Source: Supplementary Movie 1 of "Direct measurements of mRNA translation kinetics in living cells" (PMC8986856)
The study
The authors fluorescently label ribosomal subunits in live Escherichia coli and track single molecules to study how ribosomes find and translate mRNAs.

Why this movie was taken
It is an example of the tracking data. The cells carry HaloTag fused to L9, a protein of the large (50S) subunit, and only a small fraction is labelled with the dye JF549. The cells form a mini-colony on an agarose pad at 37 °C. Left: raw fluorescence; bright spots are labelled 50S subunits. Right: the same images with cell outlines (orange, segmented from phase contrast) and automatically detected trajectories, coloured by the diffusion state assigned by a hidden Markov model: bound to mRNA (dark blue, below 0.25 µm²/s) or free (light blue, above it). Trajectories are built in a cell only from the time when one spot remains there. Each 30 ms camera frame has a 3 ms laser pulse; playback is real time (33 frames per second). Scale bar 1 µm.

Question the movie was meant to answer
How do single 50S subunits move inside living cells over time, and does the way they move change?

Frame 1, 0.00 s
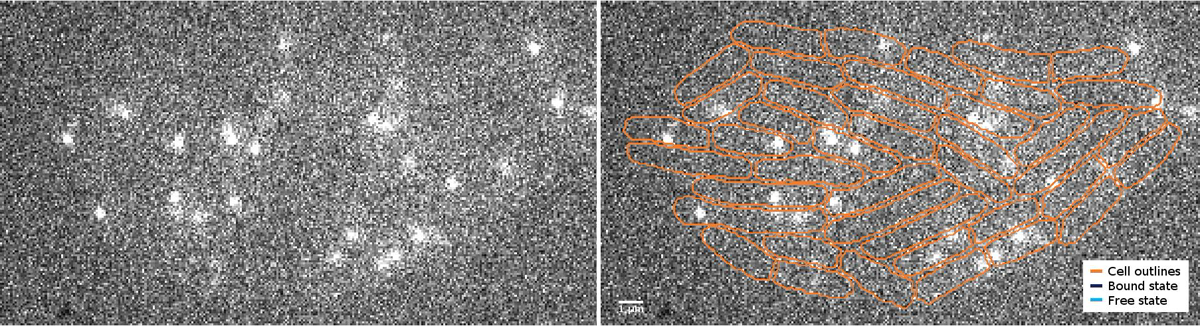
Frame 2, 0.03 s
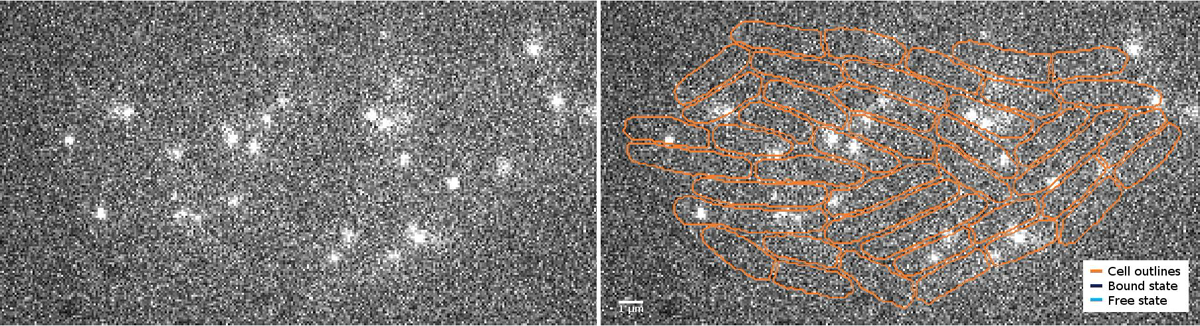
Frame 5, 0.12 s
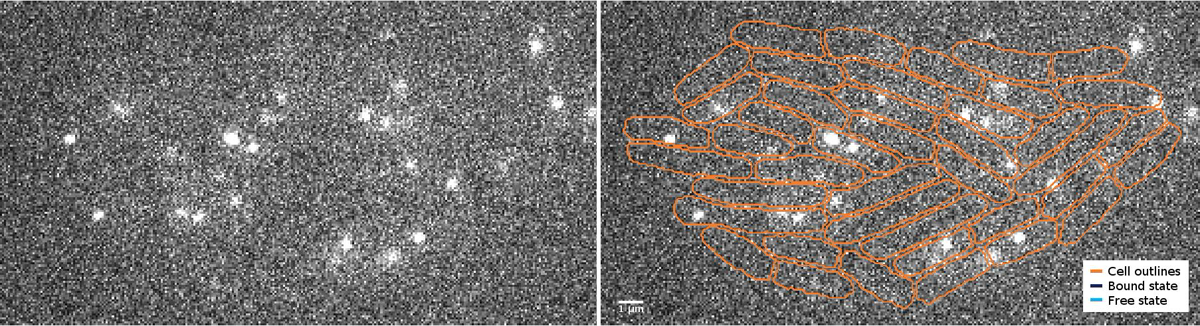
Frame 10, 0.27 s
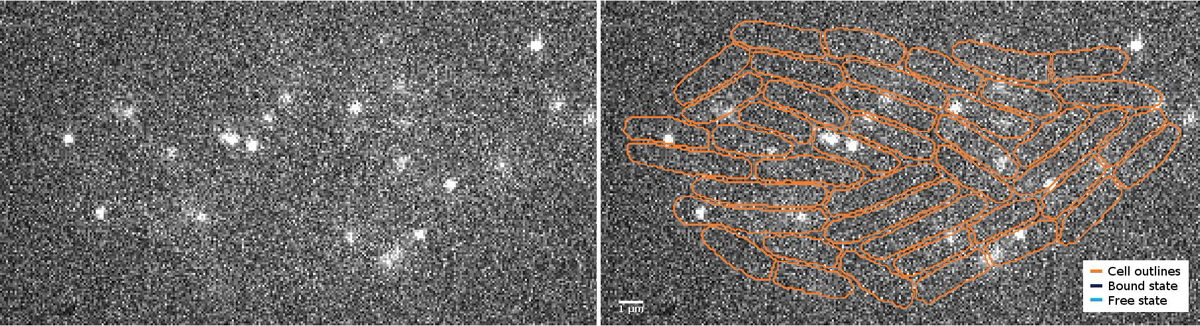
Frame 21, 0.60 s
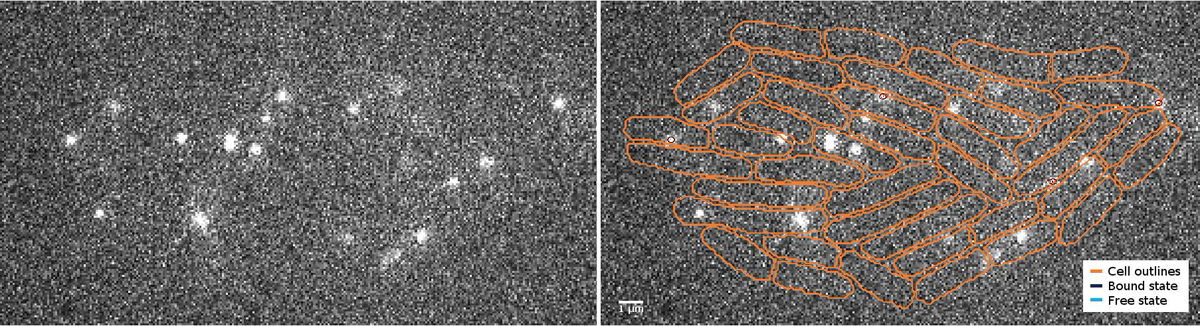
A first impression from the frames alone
After its free excursion the 50S subunit returns to, or very near, the place it left, then goes slow again. Seen: the spot holds one place from the start to about 5.34 s, then wanders 0.6-0.8 µm while free-state track is drawn. By about 6.2 s it lies within roughly 0.1-0.2 µm of its original place, and it then settles about 0.4 µm away with bound-coloured track. The notes describe slow-free-slow but not the return. Inference: a 50S finishing one round might be recaptured by the same mRNA or a neighbouring polysome, giving local recycling rather than a search of the whole cell. Alternatives: a short excursion confined near a pole returns by chance, or a second molecule is involved. The spot is much brighter on return at nearly the same lateral position, so it is probably at another depth. That argues against the identical binding site or for a molecule swap.

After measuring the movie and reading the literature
Ribosome subunit wanders, returns near start, binds again
In one bacterium, one labelled large ribosomal subunit left a spot where it had sat almost still for over five seconds, wandered for about 0.7 seconds, slowed again about 0.1 µm from that spot in the flat image, and then crept almost half a micrometre away; one such event cannot show whether it was recaptured locally or came back by chance.

First, what could not be tested. Whether a ribosome subunit is recaptured by the message it left needs a labelled message, 3D positions and many tracks. Here there is one movie and one clear event: of three cells with free-state track, one shows an unbroken close return; a second slow-free-slow cell did not come back so closely (0.48 and 0.32 µm).

The return itself is real. The spot sits nearly still for over five seconds. From frame 180 to about 201 it moves freely, D about 0.5-0.7 µm²/s, reaching 0.97 µm. In frames 202-208 it is slow again, 0.08-0.11 µm from where it left. It then creeps 0.4-0.5 µm and vanishes in one step after frame 242.

It is probably one molecule. While it is away the old place is empty (4.8 against 76.5 grey levels), the path across the change is continuous, and the hazy second signal lies outside this cell and stays constant. Against this, the spot brightens exactly when it lets go, and its total light rises 1.2-1.4 times, which a simple change of depth need not explain. A swap therefore keeps about 12 %.

The two slow phases differ. The first is almost immobile (D about 0.001-0.002 µm²/s), the second moves at about 0.05. None of 83 matched windows of the first phase reaches the second's mobility. So it does not simply rejoin an unchanged complex. The paper's own Fig. 2 shows bound 50S states spread across this range.

Is the return more than chance? In a cell-sized capsule, free diffusion ends within 0.15 µm in about 5-10 % of runs. Among runs that stray as far as this one did, it is only 2-3 %, and 1-2 % for 0.11 µm. That leans towards local capture, but the track was picked by eye afterwards, the model ignores crowding of polysomes at the pole, and the final resting place is ordinary (22-25 % or 41 % of runs end as close, conditioned or not). I keep chance capture by a different complex as most likely, about 60 %, and local recapture at about 20 %.

The source paper plots this track in Fig. 1c. Figs 2-4 and Supplementary Figs 3-5, also opened, hold only pooled data or colony images. No text I read discusses the return or distances between binding sites. A published model, PMC7940305, concludes that subunit diffusion does not limit initiation in E. coli. What is new is one measured event, without a tested cause.

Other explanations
1. LOCAL RECAPTURE by the same mRNA or a neighbouring polysome: about 20 % (same mRNA perhaps 7 %). For: 0.08-0.11 µm return; 1-3 % simulated odds given so wide an excursion. Against: mobility and focus changed, it crept away at once, n = 1, and the second cell did not return so closely. A polysome released from a tether could do this, so it is not excluded.

2. MOLECULE SWAP: about 12 %. For: brightness rises exactly at release, and total light is not conserved. Away from the spot, mid-cell signal was slightly above background before release (6.4 in frames 121-178) and higher during the excursion (14.4), though glow from the moving spot or the bright neighbour may explain both. Against: the old site is empty while the spot is away (4.8 against 76.5; 2.2 after bleaching); steps across the change are continuous, 0.09, 0.26, 0.36, 0.21 µm; no two-spot frame was seen in frames 177-185; the spot dims again in frames 187-194; the haze at (366, 106) px is outside this cell and unchanged (21, 26, 25, 24).

3. Slow second phase is trapping at the pole, not mRNA binding: about 5 %. Not testable here.

4. ARTEFACT (drift, refocus, repeated frames, state misassignment): about 3 %. Against: the neighbour bright spot stays in place and in focus to frame 205, mean shift 0.8 px (0.03 µm) between frames 141-180 and 181-205; no duplicate frames. That neighbour bleaches around frame 205, so there is no such control during the later creep.

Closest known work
Nearest opened: PMC8986856 (source). Same molecule and track, plotted in Fig. 1c; bound-free switching is its main finding. Left as new: only the measured return distance, the change in mobility between the two slow phases, and the simulated odds, for one track.

PMC7940305 (passages read): asks whether ribosomes rebind the same mRNA by diffusion; concludes diffusion is not limiting in E. coli. Theory only.

PMC4488752 (passages read): translation mostly in ribosome-rich regions outside the nucleoid; no successive sites.

PMC7538156 (passages read): profiling argues re-initiation is not a major mechanism of coupling; no tracking.

PMC9670183 (passages read): confined assembly factors at polar zones in B. subtilis; different molecules.

PMC9499511 (one passage): SRP rebinding raised as a possibility.

PMC4233708 (abstract only): closed-loop recycling theory in eukaryotes.

My searches (titles and abstracts, open papers) found no measurement of site-to-site distance for single 50S subunits.

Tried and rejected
Haze replacing the spot: rejected, it lies outside this cell and does not change. Drift or global refocus during the excursion: not seen in the neighbour. Repeated frames: none. Direct landing 0.4 µm away: rejected, it creeps there. Unchanged first complex: rejected by mobility. Brightness change as pure defocus: tested, not shown, since total light is not conserved. Chance return as commonplace: weakened by conditioning on the wide excursion (1-3 %). Further return events: one split candidate, without a close return. Two poor fits at frames 49 and 55 were left out of the main estimates.

